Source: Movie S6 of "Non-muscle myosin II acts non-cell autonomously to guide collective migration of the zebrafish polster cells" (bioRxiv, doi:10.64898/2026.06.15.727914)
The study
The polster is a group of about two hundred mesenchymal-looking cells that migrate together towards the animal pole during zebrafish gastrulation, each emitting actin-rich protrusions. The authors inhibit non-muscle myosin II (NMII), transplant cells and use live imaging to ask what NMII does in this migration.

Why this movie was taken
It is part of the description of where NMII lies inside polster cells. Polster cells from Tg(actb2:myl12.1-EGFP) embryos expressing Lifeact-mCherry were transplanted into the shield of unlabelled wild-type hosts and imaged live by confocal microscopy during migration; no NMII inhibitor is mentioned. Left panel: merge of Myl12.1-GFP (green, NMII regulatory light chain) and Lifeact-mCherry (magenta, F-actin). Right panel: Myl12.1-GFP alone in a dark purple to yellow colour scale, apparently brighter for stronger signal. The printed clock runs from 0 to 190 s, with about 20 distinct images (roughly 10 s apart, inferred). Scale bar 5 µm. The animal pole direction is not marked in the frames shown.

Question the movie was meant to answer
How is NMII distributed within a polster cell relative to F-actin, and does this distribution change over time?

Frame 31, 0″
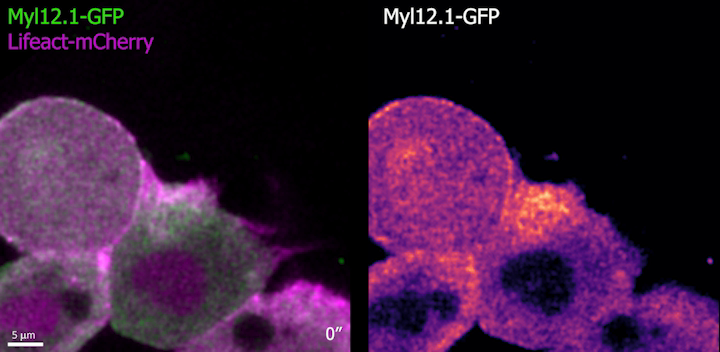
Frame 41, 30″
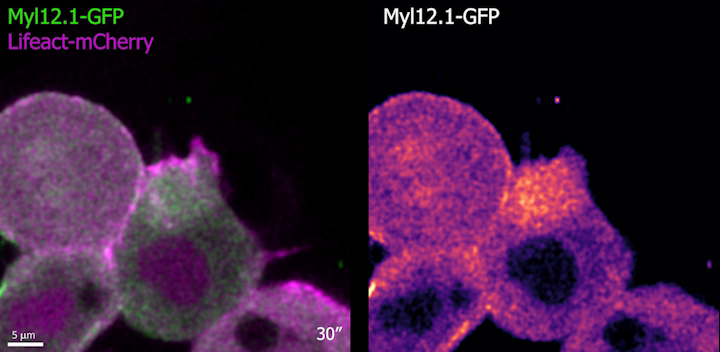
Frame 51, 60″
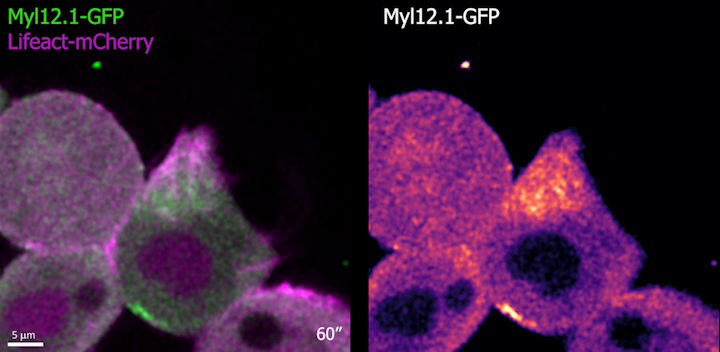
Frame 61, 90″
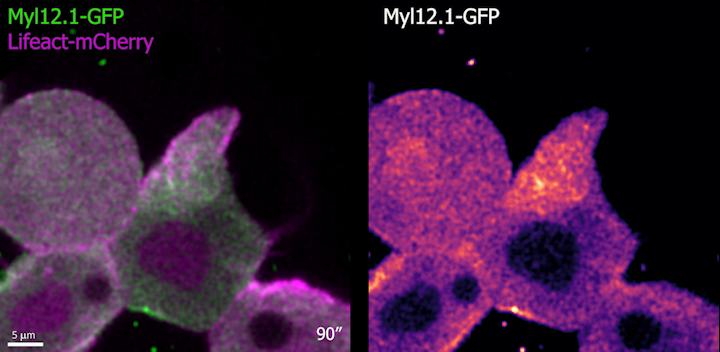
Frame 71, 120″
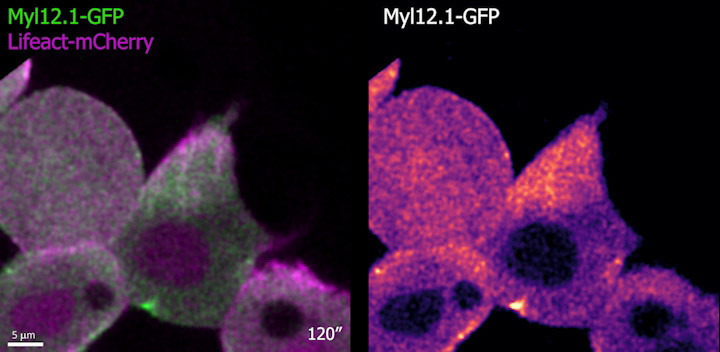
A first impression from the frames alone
A persistent, sharply bounded NMII-rich zone survives extension, stall and shortening of the protrusion. The frames show Myl12.1 filling the depth of the protrusion as a granular meshwork, not as a cortical line. It ends abruptly ahead of the nucleus while the outline goes from a ragged edge to a cone, hook, column and lobe. The boundary is often oblique (about 120-160 s): signal is strongest on the flank facing the round neighbour and weak on the free flank. The zone therefore behaves like a stable compartment that is remodelled, not a pulse tied to retraction. Known background: NMII lattices are reported at the leading edge of other migrating cells. Inference: this could be an assembled network that braces the protrusion and clears organelles from it. It could also be organelle-poor cytoplasm that gives more soluble reporter per volume, since Lifeact is also brighter there.

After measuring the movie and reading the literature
Myosin-bright zone in protrusion is equally actin-probe-bright
In one migrating fish cell a lasting myosin-bright zone ends sharply just ahead of the nucleus, but the actin probe is brighter there by the same factor and at the same edge, so the movie does not show myosin-specific enrichment; whether the cause is organelle-poor cytoplasm or a shared actin-myosin network is untested.

The test that would settle this, a neutral cytosolic marker or photobleaching in the same cell, cannot be run on these movies. What follows is one cell.

That cell carries a long-lived zone of high Myl12.1-GFP between its nucleus and protrusion tip. In 8 of 8 keyframes it is 1.7 to 1.9 times brighter than the remaining cytoplasm, and its rear edge lies 1.4 to 2 um ahead of the nuclear front in 20 of 20 images, while the protrusion changes from ragged edge to cone, column and lobe. Persistence and a bounded edge are real, and a pulse tied to retraction is unlikely. The late 'shortening' is mainly the nucleus moving towards a stationary tip.

Myosin specificity is not supported. Lifeact-mCherry rises by the same factor (1.7 to 2.0); the double ratio is 0.93 to 1.04, and zones drawn separately from each channel overlap by 0.67 to 0.94. Both edges tilt the same way throughout, not only at 120 to 160 s. The measure can find myosin-specific enrichment: the rear cortical spot of this cell has a GFP/Lifeact ratio of 2.3 to 2.9. The grain read as a meshwork has the variance of noise seen elsewhere, though a weak shared grain at early times is not excluded.

Why both reporters rise is untested. Organelle-poor cytoplasm predicts equal steps and is my slight preference (0.45). Against it, nuclear Lifeact is only about 1.1 to 1.2 times that of the non-zone cytoplasm, while the zone is 1.4 to 1.8 times nuclear; if the nucleus is a fair reference, most of the Lifeact step needs real F-actin. A proportional actomyosin network (0.4) is nearly as likely, and both may hold. Leak of Lifeact into GFP could supply a minor part.

The sharp zone repeats in 0 of 2 other myosin movies. In S5 the front is only 1.2 to 1.3 times brighter in GFP and less enriched than Lifeact; in S7, on coverslips, NMII forms discrete foci at protrusion bases.

The paper reports NMII 'within actin-rich protrusions', citing this movie and Fig. 5G, evidently the same cell. I found no cytosolic control, ratio or boundary measurement in the passages and figures read. The nearest precedent is Xenopus chordamesoderm, where apparent Dishevelled accumulation in protrusions matched dextran and reflected yolk-free cytoplasm; in neutrophils, by contrast, front NMII survived a cytosolic GFP control. Dextran co-labelling, done before in mesendoderm progenitors, would decide. Ratios are in display units with unknown black levels.

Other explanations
1. Actomyosin network with NMII and F-actin co-enriched in proportion (0.4; a mixture with the leading account is plausible). For: zone Lifeact well above nuclear; faint shared grain at 0-120 s; NMII-dependent flow in these protrusions; NMII foci at bases in S7. Against: near-exact proportionality would be a coincidence; no resolved filaments in GFP; the rear cortex, a real NMII site, gives a GFP excess of 2.3-2.9 and the zone none.
2. Myosin-specific compartment (0.05). Against: double ratio 0.93-1.04 in 8 of 8 keyframes.
3. Optical or display artefact (0.1). Saturation is excluded. GFP leaking into Lifeact: no, the rear spot barely shows. Lifeact leaking into GFP: nuclear GFP 14-15 with Lifeact 59-74 caps the leak at about 0.2-0.25, i.e. up to about a quarter of the GFP step at 0 s and less later (my arithmetic), so it can contribute but not explain it. Unknown black level could inflate both ratios. Light scatter in the yolky body dimming both channels cannot be ruled out.
4. Pulse tied to retraction: disfavoured; present at all times and the tip does not retract.

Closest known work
Nearest: PMC3793869 (opened at matched passages): in Xenopus chordamesoderm, apparent Dishevelled accumulation in protrusions reflects yolk-free cytoplasm and matches dextran. Same: apparent reporter enrichment in protrusions of yolky mesodermal cells matched by a second reporter. Differs: other protein and species, and a neutral dextran control that is missing here. Left as new: only that Myl12.1-GFP and Lifeact share step and edge in one polster cell over 190 s.
PMC13015316 (opened): neutrophil leading-edge NMII lattices, with cytosolic GFP showing no polarised enrichment and SIM resolving the structure. It is a precedent for the opposite outcome.
PMC7588466 (opened): zebrafish germ cells with front actin that can recruit myosin and myosin-dependent flow; bleb-based.
PMC5010735 (opened): mesendoderm progenitors with Lifeact-GFP plus Alexa594-dextran, so the control is feasible; passages read do not examine NMII localisation.
Qian et al. 2024 (NMII at protrusion bases, lateral line) known only through the source's citation, not opened.

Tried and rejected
12 of 20 single-axis sigmoid fits ran to implausible baselines; only 8 widths quoted. First tip tracking was caught by debris at 30-40 s; replaced by a width criterion. Phase correlation on the round neighbour gave unstable lateral shifts, so drift is not excluded. Automatic boxes in S5 fell on the label and wrong nucleus; replaced by checked hand boxes. S8: a sharp Lifeact step at the protrusion base is visible in the one DN-ROCK cell, not measured; filaments dominate and there is no myosin channel, so it is not a test. My earlier draft gave volume exclusion 0.6; lowered because the nuclear Lifeact calibration goes against it. Searches for organelle exclusion or NMII bases in polster cells gave no direct match.

